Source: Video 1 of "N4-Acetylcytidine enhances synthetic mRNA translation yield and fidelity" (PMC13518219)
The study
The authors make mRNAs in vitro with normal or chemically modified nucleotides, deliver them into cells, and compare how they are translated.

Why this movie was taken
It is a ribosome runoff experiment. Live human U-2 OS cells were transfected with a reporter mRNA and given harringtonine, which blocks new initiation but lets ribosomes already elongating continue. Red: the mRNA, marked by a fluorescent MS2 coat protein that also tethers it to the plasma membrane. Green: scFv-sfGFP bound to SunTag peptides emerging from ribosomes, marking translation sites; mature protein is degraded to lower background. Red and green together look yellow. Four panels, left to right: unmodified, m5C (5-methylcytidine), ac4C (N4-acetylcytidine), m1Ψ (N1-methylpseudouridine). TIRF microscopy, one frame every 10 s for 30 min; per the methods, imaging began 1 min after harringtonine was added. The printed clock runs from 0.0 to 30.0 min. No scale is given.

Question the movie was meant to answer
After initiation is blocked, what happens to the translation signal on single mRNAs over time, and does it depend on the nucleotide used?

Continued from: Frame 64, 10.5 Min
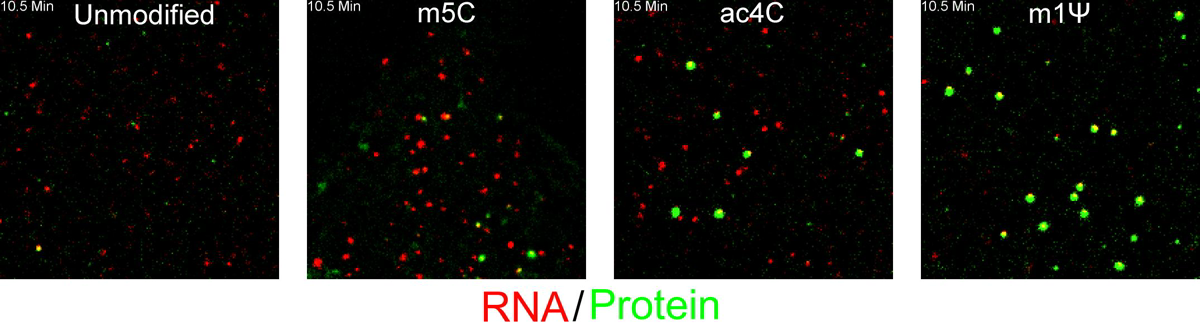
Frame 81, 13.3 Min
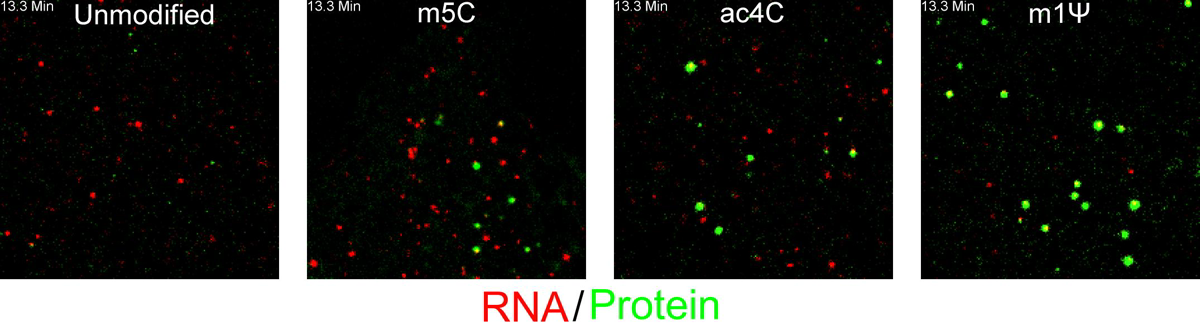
Ribosome clearance now separates the conditions about 14.3 min after harringtonine: unmodified mRNAs are nearly empty, m5C keeps under a fifth of its starting SunTag, ac4C a little over a third, and m1Ψ about 60%, on two-thirds of its sites. The unmodified mRNA that regained SunTag fades within about a minute, then brightens and dims again as a small mixed spot; coat protein varies too, so movement in depth probably contributes.

In m5C, the large SunTag-rich site near the lower edge shrinks over about two minutes but remains, as slow, partial runoff would look. Two stationary neighbours stay loaded, and bright SunTag sites appear above them, probably moving in, since initiation is blocked.

One upper-central ac4C site, long persistent, dwindles after about 12 min, consistent with late runoff, although its coat protein also weakens. The other large ac4C sites persist. In m1Ψ, one small lower site shifts toward coat protein and a few others have shrunk, while the rest stay bright. At the cited rates, ribosomes could have covered about 2,600–4,300 codons, so very slow, queued or stalled ribosomes are increasingly likely there.

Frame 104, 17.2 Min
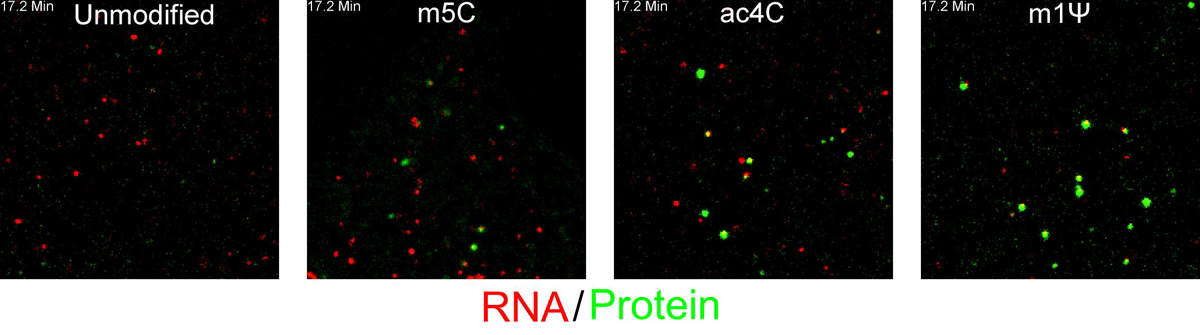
M1Ψ polysomes keep losing nascent chains, slowly and unevenly, about 18.2 min after harringtonine; summed SunTag drops from about 60% to 40% of its start. An upper-left m1Ψ site shrinks within about a minute, near 14 min, to a small spot in which coat protein persists, as runoff on a retained mRNA would look. The lowest right site drops sharply within about 40 s and then stays small, with coat protein visible at times; its neighbour above shrinks later, over roughly two minutes. Both fit partial runoff, although the first drop is abrupt enough for axial movement to contribute. One member of the central trio fades away without resolved mRNA, so departure remains possible. The upper central site and the remaining pair stay bright, which argues against uniform bleaching.

In m5C, most right-hand SunTag sites are gone, but two near the lower edge remain loaded. The last unmodified mRNA with SunTag loses it near 15.5 min; coat protein reappears there, though a silent neighbour lies close. ac4C keeps its large upper and lower sites; a small double-labelled mRNA that appears and stays probably moved in.

At the cited rates, ribosomes could have covered about 3,300–5,500 codons. Gradual m1Ψ losses favour slow or queued ribosomes at some sites, while stalling remains possible at the unchanged ones.

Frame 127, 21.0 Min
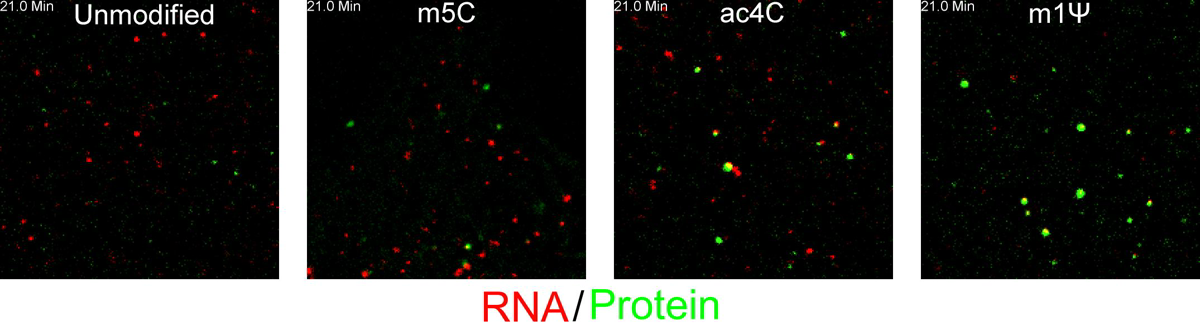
Ribosomes are now draining from some of the heaviest polysomes, about 22 min after harringtonine, so slow clearance explains these better than permanent stalling. In ac4C, the large upper site, loaded since early on, shrinks over about three minutes to a small site with coat protein at times, and the lowest large site dims too. Its upper-left neighbour is gone by 19.7 min without resolved mRNA, so departure remains possible. A central ac4C site brightens and stays bright; with initiation blocked, a loaded mRNA probably moved in or came into focus.

In m1Ψ, the large right site shrinks as coat protein becomes clearer, fitting partial runoff on retained mRNA. One of the central pair fades, but its partner and the upper sites stay bright, so delay varies between mRNAs.

In m5C, the upper of the two lower-edge sites nearly disappears, while its neighbour stays loaded. Unmodified mRNAs remain essentially empty; nearby SunTag spots are probably visitors. At the cited rates, ribosomes could have covered about 4,000–6,600 codons.

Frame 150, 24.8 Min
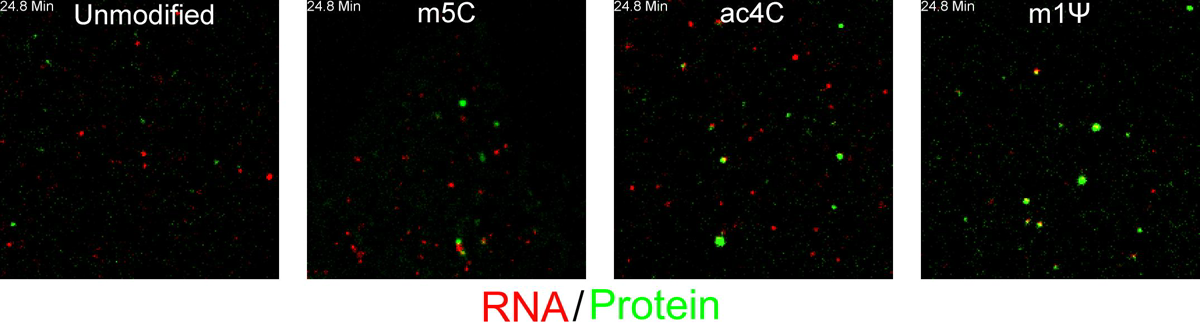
Clearance continues slowly but unevenly about 25.8 min after harringtonine, so delay seems to vary between mRNAs carrying the same modification. In m1Ψ, one lower-left polysome loses most of its SunTag within the first two minutes and ends as a small mixed spot, fitting partial runoff on retained mRNA. The upper-left site does the same between about 22.5 and 24 min: its coat protein becomes clearer as SunTag shrinks and briefly stands almost alone, so ribosomes most likely terminated there. An m1Ψ mRNA higher up, mostly coat protein before, shows small SunTag signal again, probably a change in depth. The two central sites stay bright, suggesting very slow, queued or stalled ribosomes: at the cited rates, unhindered ones could have covered about 4,600–7,700 codons.

In ac4C, the central site that had brightened shrinks within about 80 s, then holds, fitting partial runoff or movement in depth. The lowest large site brightens at the end, after a smaller spot appears against it, so a second loaded mRNA may have joined it.

The m5C lower-edge site stays loaded as silent mRNAs crowd beneath it; SunTag spots higher up are mobile. Unmodified mRNAs remain essentially empty, and fewer are visible, perhaps through detachment, decay or bleaching.

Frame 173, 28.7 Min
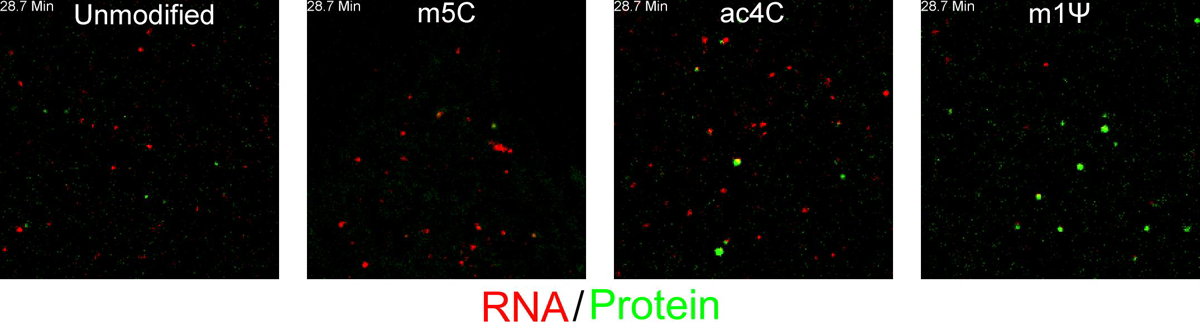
A long-resistant m1Ψ polysome is now losing nascent chains, about 29.7 min after harringtonine. The lower of the two bright central m1Ψ sites declines gradually from about 26.5 min, by roughly a third, which favours slow or intermittently queued ribosomes over permanent stalling. The upper one stays bright until about 28 min and dips only in the last half minute, too briefly to tell runoff from focus. The small double-labelled m1Ψ mRNA above them loses its SunTag near 27 min and stays as a coat-protein spot for the next minute or so, as completed runoff would look.

In m5C, the long-loaded lower-edge SunTag signal separates from the crowded silent mRNAs and then disappears within about 40 s, so departure is as likely as runoff. One small double-labelled m5C site higher up persists.

ac4C keeps its central and lowest sites. The lowest dims and rebrightens, so that change is not runoff, and its earlier brightening need not mean a second mRNA joined.

Unmodified mRNAs remain empty. One SunTag spot near them has been there at almost constant brightness since the first frame without visible mRNA, so it is probably immobile protein rather than a polysome, and its steadiness argues against strong bleaching.

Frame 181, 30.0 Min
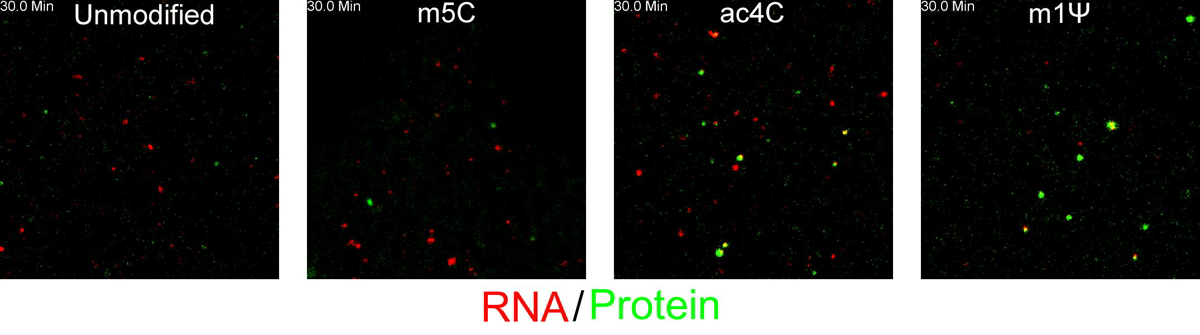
By the end, about 31 min after harringtonine, ribosomes remain on a few m1Ψ and ac4C mRNAs, while unmodified mRNAs are essentially silent. The upper central m1Ψ site brightens again, with coat protein, so its brief shrinkage was probably at least partly focus. Its central neighbour stays reduced but loaded, and the lower-left site also persists.

In ac4C, the lowest site stays loaded beside a small double-labelled mRNA. The central site shrinks at the end, too briefly to call runoff. In m5C, the crowded silent mRNAs disperse, one upper-right site keeps SunTag with fluctuating coat protein, and a bright SunTag particle arrives and wanders past a silent mRNA.

At the cited rates, unhindered ribosomes could have covered about 5,600–9,300 codons. Across the movie, unmodified and m5C mRNAs lose half of their SunTag within about 4–4.5 min of imaging, ac4C by about 6 min with a lasting remainder, and m1Ψ only by about 14 min, ending at about a fifth. Slow or queued elongation fits the m1Ψ delay best, with some stalling possible, but leaky initiation block, arriving polysomes and cell-to-cell variation remain untested by these single fields.

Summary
Each mRNA is tethered at the plasma membrane by its coat protein, and its ribosomes carry nascent SunTag chains that bind scFv-sfGFP. Harringtonine blocks new initiation, so elongating ribosomes should finish, release their chains and leave a silent mRNA behind. At 0 min all four conditions had loaded polysomes, with the heaviest SunTag signal on ac4C and m1Ψ. Summed SunTag fell from about 2 min on unmodified and m5C mRNAs and was halved by about 3.5 and 4.5 min; an unmodified pair lost SunTag by 4.2 min and stayed as silent, tethered mRNAs. ac4C began to fall near 3 min, reached half by about 6 min, then held a slowly shrinking remainder on a few large sites. m1Ψ stayed nearly flat for about 7 min, then emptied unevenly to about 60% at 13.3 min and a fifth at 30 min, on about a third of its sites. One m1Ψ mRNA shrank from 7 min and was silent by 9.5 min. Some losses were departure, because coat protein vanished too, and one unmodified mRNA lost SunTag near 7 min but regained it by 10.5 min.

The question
The movie answers this largely. After initiation is blocked, translation signal falls on single mRNAs, and the timing depends on the condition: unmodified and m5C are fast and similar, ac4C is intermediate with a slow remainder, and m1Ψ is clearly slowest. The contrast is plainest at 5.0–7.0 min, when m1Ψ keeps about nine-tenths of its SunTag. mRNAs remained while SunTag left, so termination explains much of the early loss; bright m1Ψ sites persist under the same imaging, so bleaching does not. The study's later runoff movie shows the same order in its control cells: ac4C sites were halved by about 4 min, whereas m1Ψ held for about 8 min and was nearly gone by 30 min. Slower or queued elongation fits best. One cell per condition, few unmodified sites, unequal loads, clipped display of the brightest sites and mobile spots mean replicate, tracked measurements are needed for rates.

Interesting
1. The conditions with the brightest polysomes at 0 min, ac4C and m1Ψ, also cleared last. Slow ribosomes could pack more densely even without faster initiation; in reticulocyte lysate, N1-methylpseudouridine mRNA showed ribosome pausing [PMC9303281]. Confidence is moderate for the pattern and low for the cause. Calibrating SunTag per ribosome and measuring initiation and elongation separately would test it.

2. mRNAs with the same modification emptied at very different times; some m1Ψ sites were silent by 10 min while one stayed bright to the end. Occasional ribosome queues, or mRNA-to-mRNA differences in modification or integrity, could explain this. Confidence is moderate, since focus changes contribute. In the study's later movie, m1Ψ sites fell from about 36 to 10 by 20 min in a control cell but from about 14 to 10 in a cell depleted of the collision sensor ZNF598. That is one cell each, so tracking many mRNAs in many cells is needed.

3. Many m1Ψ translation sites showed weak or fluctuating coat protein, and few silent m1Ψ mRNAs were visible. Modified uridines may weaken coat-protein binding to the MS2 hairpins, hiding silent mRNAs, or most of these mRNAs may really be translating. Confidence is low. Binding assays on modified hairpins and single-molecule FISH would separate these.

